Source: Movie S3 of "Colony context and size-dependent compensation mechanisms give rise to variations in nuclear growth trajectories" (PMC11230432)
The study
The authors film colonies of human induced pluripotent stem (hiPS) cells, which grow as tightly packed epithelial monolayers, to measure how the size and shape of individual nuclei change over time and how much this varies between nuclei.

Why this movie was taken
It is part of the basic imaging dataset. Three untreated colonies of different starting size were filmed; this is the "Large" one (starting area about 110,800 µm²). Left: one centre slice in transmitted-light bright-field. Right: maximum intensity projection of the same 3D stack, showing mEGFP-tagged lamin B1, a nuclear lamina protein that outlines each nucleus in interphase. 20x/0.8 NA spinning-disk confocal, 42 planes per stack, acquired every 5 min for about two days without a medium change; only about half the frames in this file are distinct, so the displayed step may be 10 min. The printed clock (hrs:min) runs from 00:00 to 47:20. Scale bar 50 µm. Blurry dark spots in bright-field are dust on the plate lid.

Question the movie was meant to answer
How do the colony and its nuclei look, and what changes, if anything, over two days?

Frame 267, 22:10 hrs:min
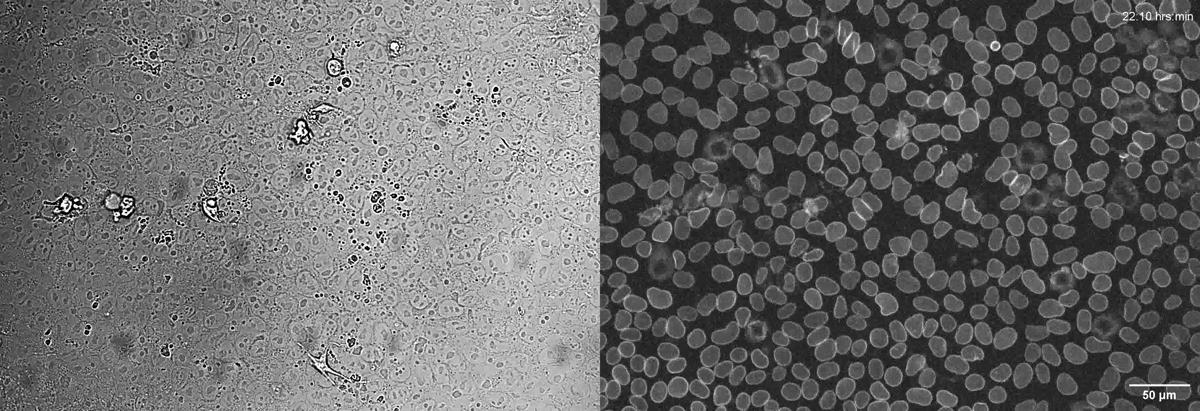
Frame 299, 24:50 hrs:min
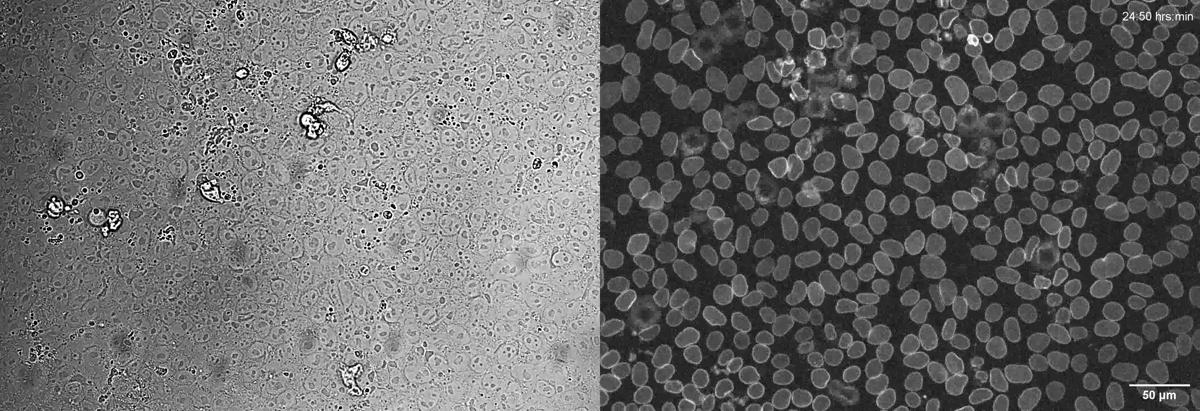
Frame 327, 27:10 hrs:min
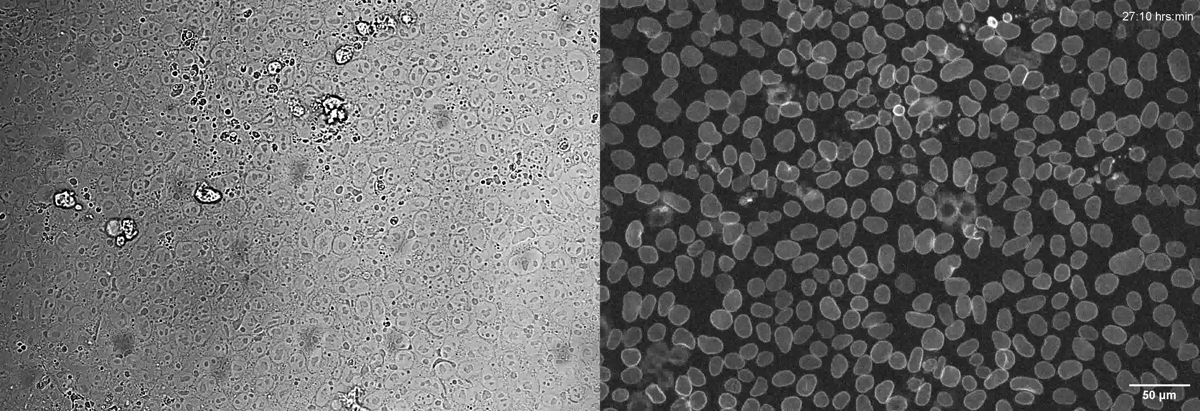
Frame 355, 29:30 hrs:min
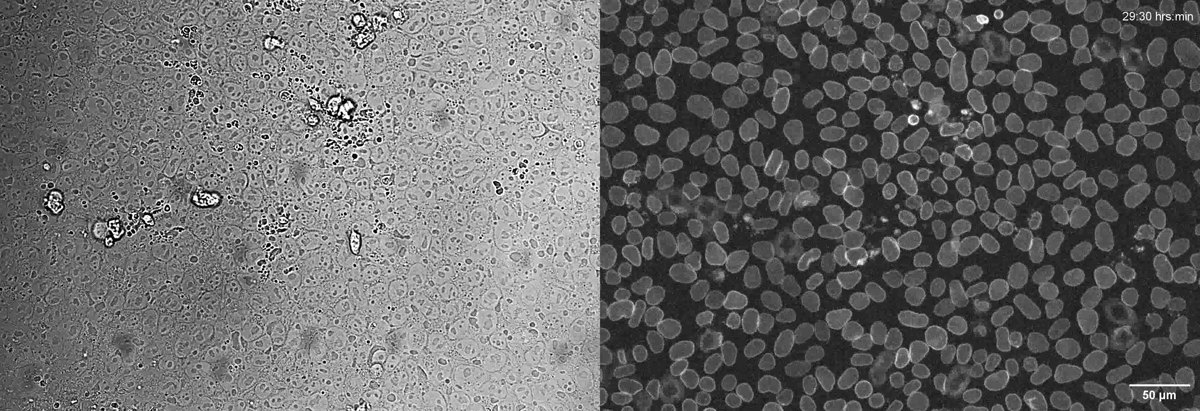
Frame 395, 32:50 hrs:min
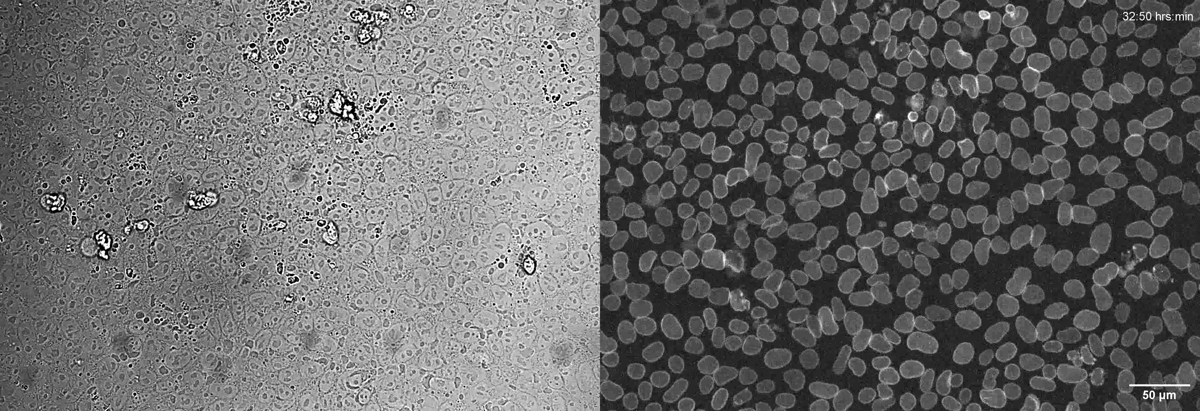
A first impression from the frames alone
A fourth giant nucleus is lost slowly after mitosis and may give rise to a mobile overlying cell. The notes list three giants lost in mitosis. Another very large nucleus can be followed here from about 20:15-21:35 through 27:10. It forms an unusually wide haze at 28:20. At 29:30-29:45 the site holds broken, patchy lamin B1 with many tiny specks instead of two smooth daughters, and patchy or clumped lamin B1 is still near there at 32:25. A refractile body appears at the same place at 32:25-32:50 and becomes spindle-shaped by 35:00. Inference: the cell left mitosis with a fragmented or micronucleated nucleus and was expelled about 4 h later, unlike the three prompt losses. This would also give one mobile body on top of the sheet a traceable origin. The link between fragments and body rests on position alone.

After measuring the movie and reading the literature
One giant nucleus divides; both daughters later die
In one abnormally large stem-cell nucleus, division was unusually slow but still produced two daughter nuclei, which broke up about 3 and 6 hours later, the first turning into a shiny dead-cell body on top of the sheet; the source paper already reports this fate for overgrown nuclei.

What cannot be settled comes first. No DNA, p53 or viability marker was imaged and only projections are available, so ploidy, missegregation and cause of death are inference. Giants are too few, and their fates too mixed, to prove that size or slow mitosis kills daughters.

What is seen concerns one cell. A nucleus with 2.95 times the median projected area, the largest in the field, loses its lamina at about 28:00-28:10 and splits at about 29:05. Its gap from last mother outline to first daughter outline is 15 frames; none of 87 strictly matched divisions in that period reach this, and 2 of 103 do under looser matching.

The first reader's stills then skip the key minutes. Two daughters form, each tracked continuously in the paper's own segmentation. Bright specks between them fade. Ordinary mitoses leave specks too, and my score could not tell them apart, so micronuclei are unproven.

Both daughters regain smooth outlines. At 32:10-32:35 the lower one shatters while a refractile body swells on exactly that spot. The body is most likely its corpse, although it does change shape and move. At 34:55-35:20 the upper daughter shatters as well, which the first reader missed. The 'fragmented nucleus' claim is thus refuted by two intact daughters, while the origin of the body is traced more firmly.

Is this typical of giants? About 13-14 of 164 ordinary daughters (8%) die within 6.7 h, sometimes as pairs. Of nine dividing giants in this colony, two have clear daughter death, three leave no daughter I could find, two have both daughters alive when last seen, and two are unclear. In the Medium colony one of five, the largest, lost one daughter. This agrees with a raised risk but does not establish it, and it also shows that giants can divide successfully.

The source paper has larger numbers and already reports the class: 53 long-growing nuclei, of which 42 divided; 21 of these had daughters that died, 10 succeeded and 11 were unknown. It suggests a link with long mitoses and says that debris of dying cells is extruded. Figures 1-4 and 7 do not show this cell. Because it was already formed at the first frame, it is probably outside the paper's counted set. Death after faulty mitosis in pluripotent cells is also known elsewhere.

What remains new is a single well-traced example with staggered sister deaths: a correction to the first reading, not a discovery.

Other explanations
(a) Original reading: one fragmented or micronucleated nucleus expelled about 4 h later. Against: two tracked daughters. 0.02.
(b) Specks are true micronuclei. For: slow mitosis, specks between daughters. Against: no closed shells resolved, they fade by about f372, and they are not specific: at f300-400, 2-27% of normal divisions score at least as high as the giant, depending on delay (83 divisions); early and late in the movie often more, up to 75%; the neighbour's division scores similarly; random positions have a 90th percentile above the giant at 4 of 5 delays. The score is thus uninformative. 0.25.
(c) Body drifted in. Against: nothing refractile there until it inflates in place. 0.03.
(d) Body comes from the neighbour's new daughters. Against: both remain as nuclei beside it after f392. 0.05.
(e) Body is a living motile cell. For: it changes to a spindle shape and moves (about 28 um net by f445, crude tracking). Against: it arises as the nucleus shatters, and out-of-focus lamin debris stays with it. No viability marker. 0.08.
(f) Chance death in an ageing culture, unrelated to size. For: 8% base rate, a few ordinary sister pairs also both die, and several giants leave living daughters. Against: 2 of 2 here; the paper's larger count. 0.4.

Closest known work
Nearest: PMC11230432 (source; passages and figures opened): same colonies, same class, same fate, same suggested link to long mitosis. Left as new: only the single-cell detail (duration, staggered sister deaths, origin of one bright-field body).
PMC6411485 (passages opened): human pluripotent cells, lagging chromosomes in 22% of mitoses, mitosis about 29 min, ready apoptosis after drug-induced abnormal mitosis; not giant nuclei.
PMC4110749 (passages opened): hESC daughters, both dying in 62% of first divisions after sparse plating; not a mature sheet.
PMC12550545, PMC11466822 (search abstracts only): reviews of mitotic duration and p53.

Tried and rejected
Against or uninformative: speck score does not separate the giant from normal mitoses or random positions; giants' fates are mixed; in strictly matched divisions mitotic gap rises only weakly with size (rho 0.23); the two divisions it matched for nuclei above 2.2x had gaps of 7 and 9 frames, i.e. normal, but one (f247) is a merged-track error.
Failures: checks gave no output and were redone (13, 17). My threshold segmentation merged crowded nuclei, so areas come from the paper's movie. Automatic 'lost' daughters are inflated by tracking breaks; 17 short-lived candidates were checked by eye, about 13-14 accepted, without blinding.
Not run: Small colony scoring; size-matched fate statistics (too few giants).

